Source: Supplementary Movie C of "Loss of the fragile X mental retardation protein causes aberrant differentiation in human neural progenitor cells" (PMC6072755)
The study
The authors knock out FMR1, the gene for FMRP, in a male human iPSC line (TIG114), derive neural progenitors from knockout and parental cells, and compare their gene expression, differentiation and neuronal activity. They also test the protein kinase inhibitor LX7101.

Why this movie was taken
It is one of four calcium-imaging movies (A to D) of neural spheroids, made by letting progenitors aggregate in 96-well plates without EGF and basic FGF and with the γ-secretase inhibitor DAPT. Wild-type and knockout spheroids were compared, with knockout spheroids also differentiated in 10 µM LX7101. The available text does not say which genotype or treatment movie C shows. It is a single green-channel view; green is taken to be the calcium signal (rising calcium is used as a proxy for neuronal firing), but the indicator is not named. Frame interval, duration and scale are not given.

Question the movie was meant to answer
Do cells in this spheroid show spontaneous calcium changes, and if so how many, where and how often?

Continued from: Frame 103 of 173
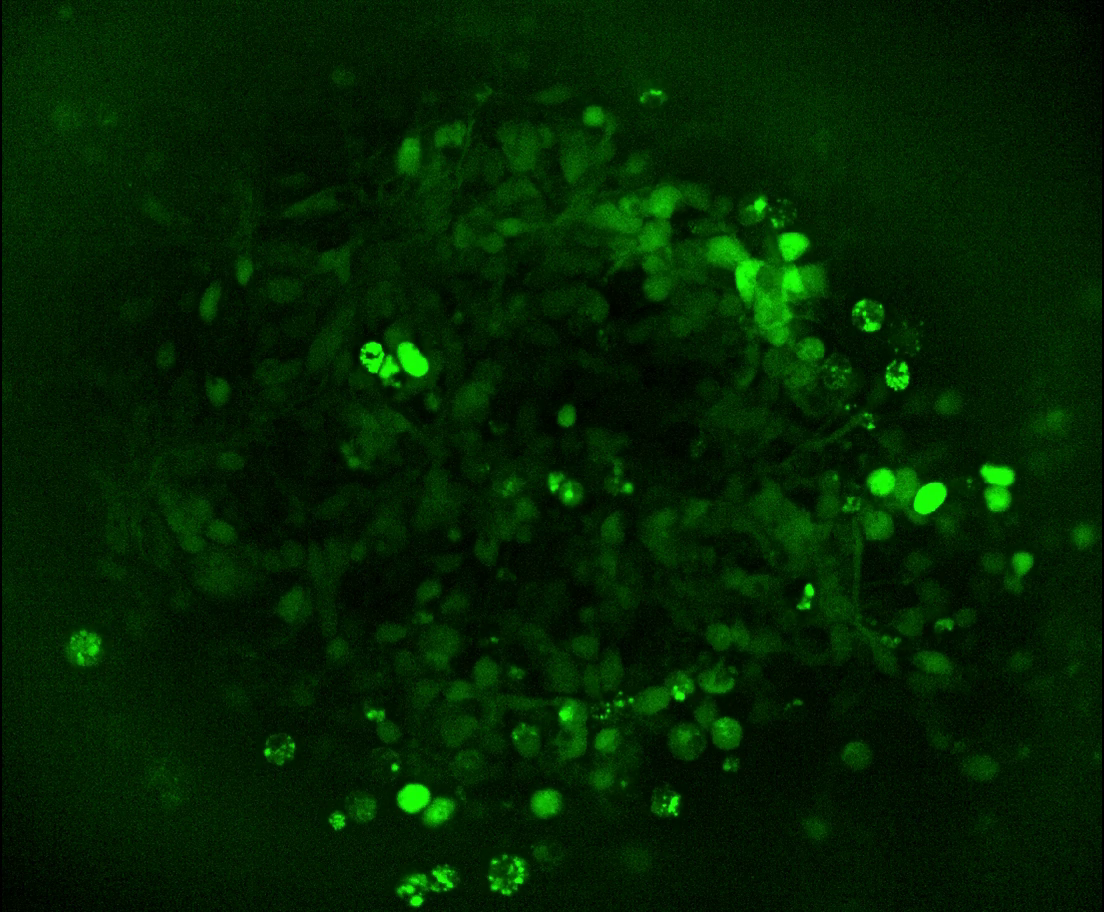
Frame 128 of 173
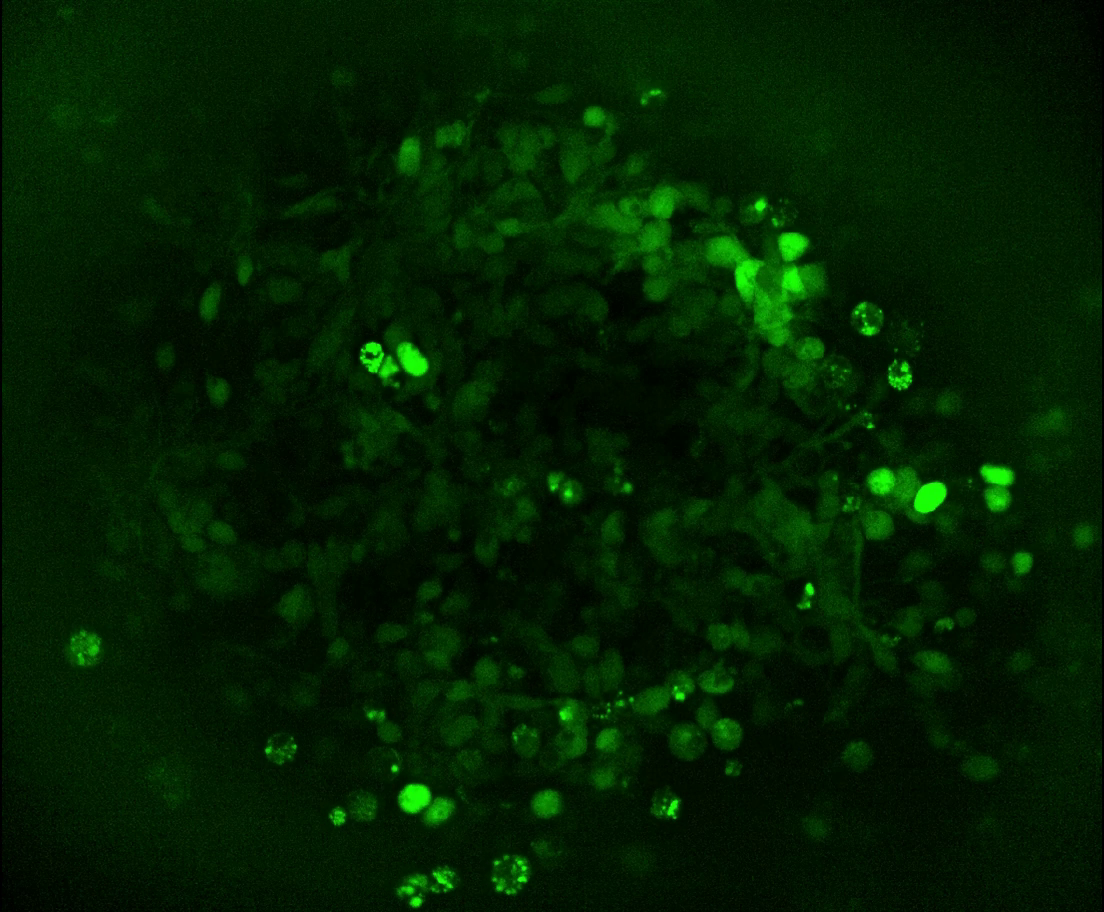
The interior cell and a second strongly active cell have fired almost together. The interior cell cleared the load it carried at the last time point within about six frames, then fired again, peaking fifteen frames ago and recovering by nine frames ago. The second cell is elongated and lies near the lower outer edge, just beyond the branching process. Its narrow outer end lit up weakly seventeen frames ago; three frames later its middle jumped nearly fivefold in a single step, and its far end rose more slowly, peaking several frames afterward. The middle fell by half within about six frames and is close to rest, while the far end is still clearing. A local start followed by invasion of the whole cell fits a process triggering calcium entry along a young neuron's membrane, or regenerative ER release spreading through a radial-glia-like progenitor; the movie does not separate them.

A slender cell deeper in the lower tissue brightened weakly over the same few frames, and the stellate cell's soma had a slow rise just before. This could be a brief shared input. It happened once, however, and the interior cell's other events had no partner starting with them, so chance overlap is as likely as coupling.

The interior cell has since been quiet for longer than its first interval, so its firing is irregular.

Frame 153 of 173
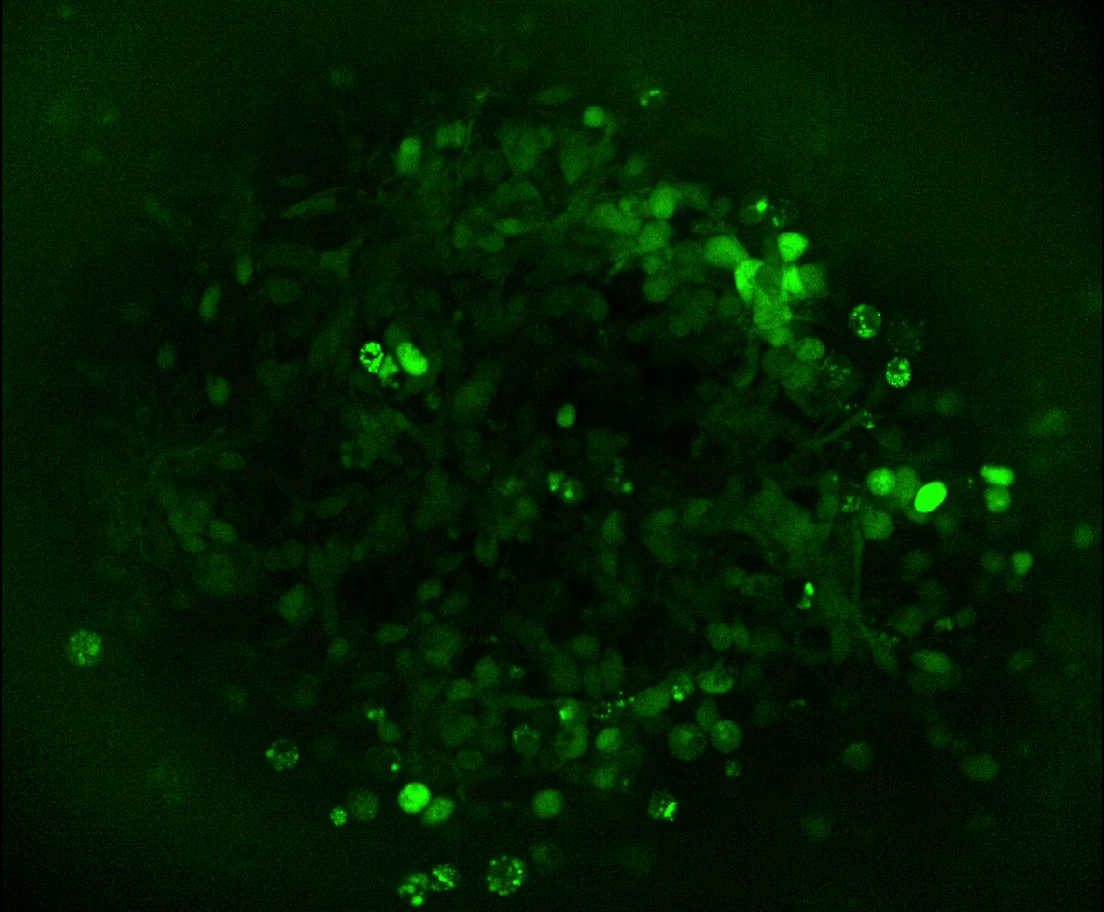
The interior cell has just fired again after its longest silence, so its signalling machinery still works this late in the recording. Its soma stayed at rest for about thirty frames, rose slightly two frames ago and is now at a full-sized peak, without moving. This abrupt jump from a quiet baseline repeats the earlier onsets and fits a young neuron crossing threshold and opening voltage-gated calcium channels. Fast ER release remains possible, and the cell has yet to recover from this event.

During that silence other cells were active. A small cell just below the central rounded bodies more than doubled its signal about fourteen frames ago and cleared over about eight frames, a time course close to the interior cell's. An oval cell in the row of cells along the lower margin brightened slowly along one edge and took nearly twenty frames to subside, though a small change of shape may contribute. On the opposite flank a thin process is now at or near the peak of a rise that began about three frames ago, close in time to the interior cell but far from it. One such coincidence does not establish a connection. The elongated cell near the lower outer edge has lost its last trace of signal and shows no repeat, and the upper-flank cluster shows no clear transient.

A rounded central body has faded further, leaving bright spots, consistent with continuing dye loss or bleaching around a trapped fraction.

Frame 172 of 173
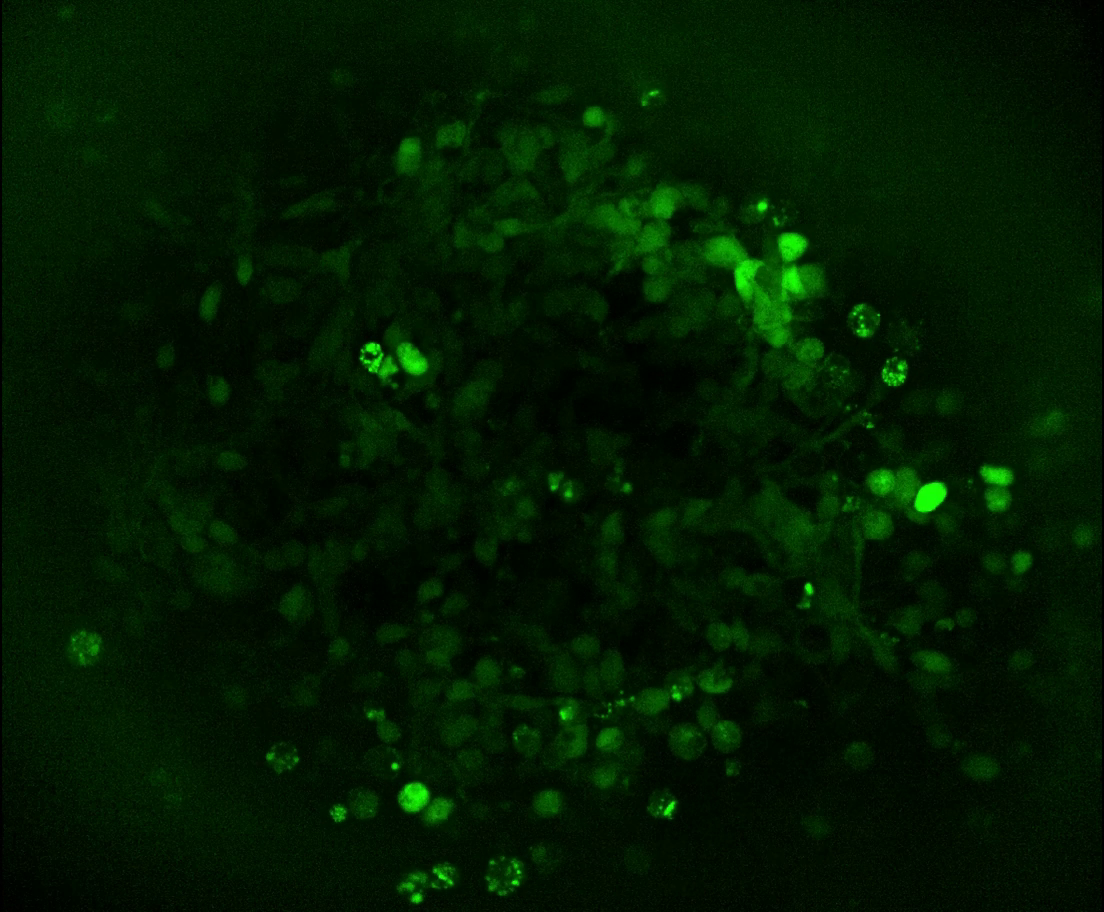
The interior cell recovered from the event at the last time point and then fired one more complete calcium transient, so pumps, exchangers and the trigger all still work near the end of the recording. Its soma was back near rest six frames after the last time point, jumped again nine frames ago to almost the same height, and cleared with the same time course over about six frames; it is now barely distinguishable from its dim neighbours. The ten-frame gap between these two peaks matches its usual spacing, so the long silence before them was a pause rather than a decline.

A cell lying among speckled debris on the bright flank roughly doubled its signal about fifteen frames ago and recovered over some nine frames, and the small cell below the central bodies flickered weakly near the end. The upper-flank cluster stays bright without a transient in this interval, so better dye loading or chronically raised calcium probably explains its standing brightness. The elongated cell has not repeated.

Across the recording this spheroid therefore contains one frequently active cell, probably a young neuron, and several cells or processes that fire once or a few times, mostly more weakly and slowly. They show no sustained synchrony, and the unstated genotype prevents attributing this pattern to FMRP.

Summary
FMRP normally restrains translation of many synaptic and channel proteins, so its loss could alter neuronal excitability. In this spheroid, mitogen withdrawal and Notch blockade should move progenitors toward neurons; γ-secretase inhibition does this in other human iPSC-derived neural progenitors [PMC5063571]. One compact interior cell fired eleven calcium transients, peaking near frames 3, 11, 27, 47, 57, 71, 86, 103, 113, 153 and 163. Onsets took one to three frames and decay to near rest about six. The rise stayed at roughly four to six times resting brightness despite the general fade. This fits spontaneous depolarization followed by pumping, though ER release is not excluded. An elongated cell near the lower outer edge lit up at one end at frame 111, throughout by 114, and largely cleared by 128, overlapping the interior cell's event at 113. Other cells and processes, including parts of the upper-flank cluster, showed smaller or slower transients. Meanwhile many rounded, probably damaged bodies faded progressively. The kymograph crosses one at the lower margin, whose signal declines smoothly without recovery, unlike a transient.

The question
Yes. With no visible stimulus, about ten cells or processes changed calcium and recovered. The interior cell dominates, with eleven events. The elongated cell fired once strongly. Smaller or slower events occurred in a process along the inner margin of the upper-flank cluster (frames 21 and 41), that cluster's outermost cell (54), a stellate cell and its process on the opposite upper side (30, 43, 80, 109), a branched cell on the bright flank (57–69), thin processes on the opposite side (60, 153), a small outer-flank cell (90–107), a small cell below the central bodies (137–141) and a flank cell among debris (157). Weaker events are not all certain, and saturation, fading or focal depth could hide more, so the count is a minimum. About three in ten frames repeat the previous image and the last is blank, leaving 120 distinct images; the interior cell's peaks are 6 to 14 images apart, apart from one gap of 28. Without a frame interval no true rate can be given, and firing itself was not measured. For comparison, movie D has more sites that rise steeply and repeatedly, but the genotype and treatment of each movie are unstated.

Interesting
First, many rounded bodies lose signal far faster than the upper-flank cluster: several fall to a quarter or less of their starting brightness, while the cluster keeps about two thirds, and several go from smooth to speckled. Uniform bleaching alone would not readily explain this. Leaky membranes with dye trapped in compartments could, though falling saturation may simply reveal existing speckles. Confidence is moderate; test with propidium iodide, annexin V and a calcium-insensitive dye.

Second, calcium in the elongated cell starts at one narrow end, then invades the middle and finally the far end, which clears last. This could be input at a process followed by voltage-driven entry, or a wave of ER release in a radial-glia-like progenitor. Confidence in the sequence is high, in its cause low; ER depletion, calcium-channel block and neuronal or glial marker staining would separate them.

Third, the interior cell fires irregularly and, apart from one overlap with the elongated cell at 113–114, without a consistent partner: averaging the field around its onsets shows no other cell rising with it above chance. It may be an intrinsically excitable young neuron. Confidence is moderate for autonomy, low for mechanism. Tetrodotoxin, calcium-channel and glutamate-receptor blockers, ER depletion and patch recording would distinguish intrinsic firing, synaptic drive and store release.

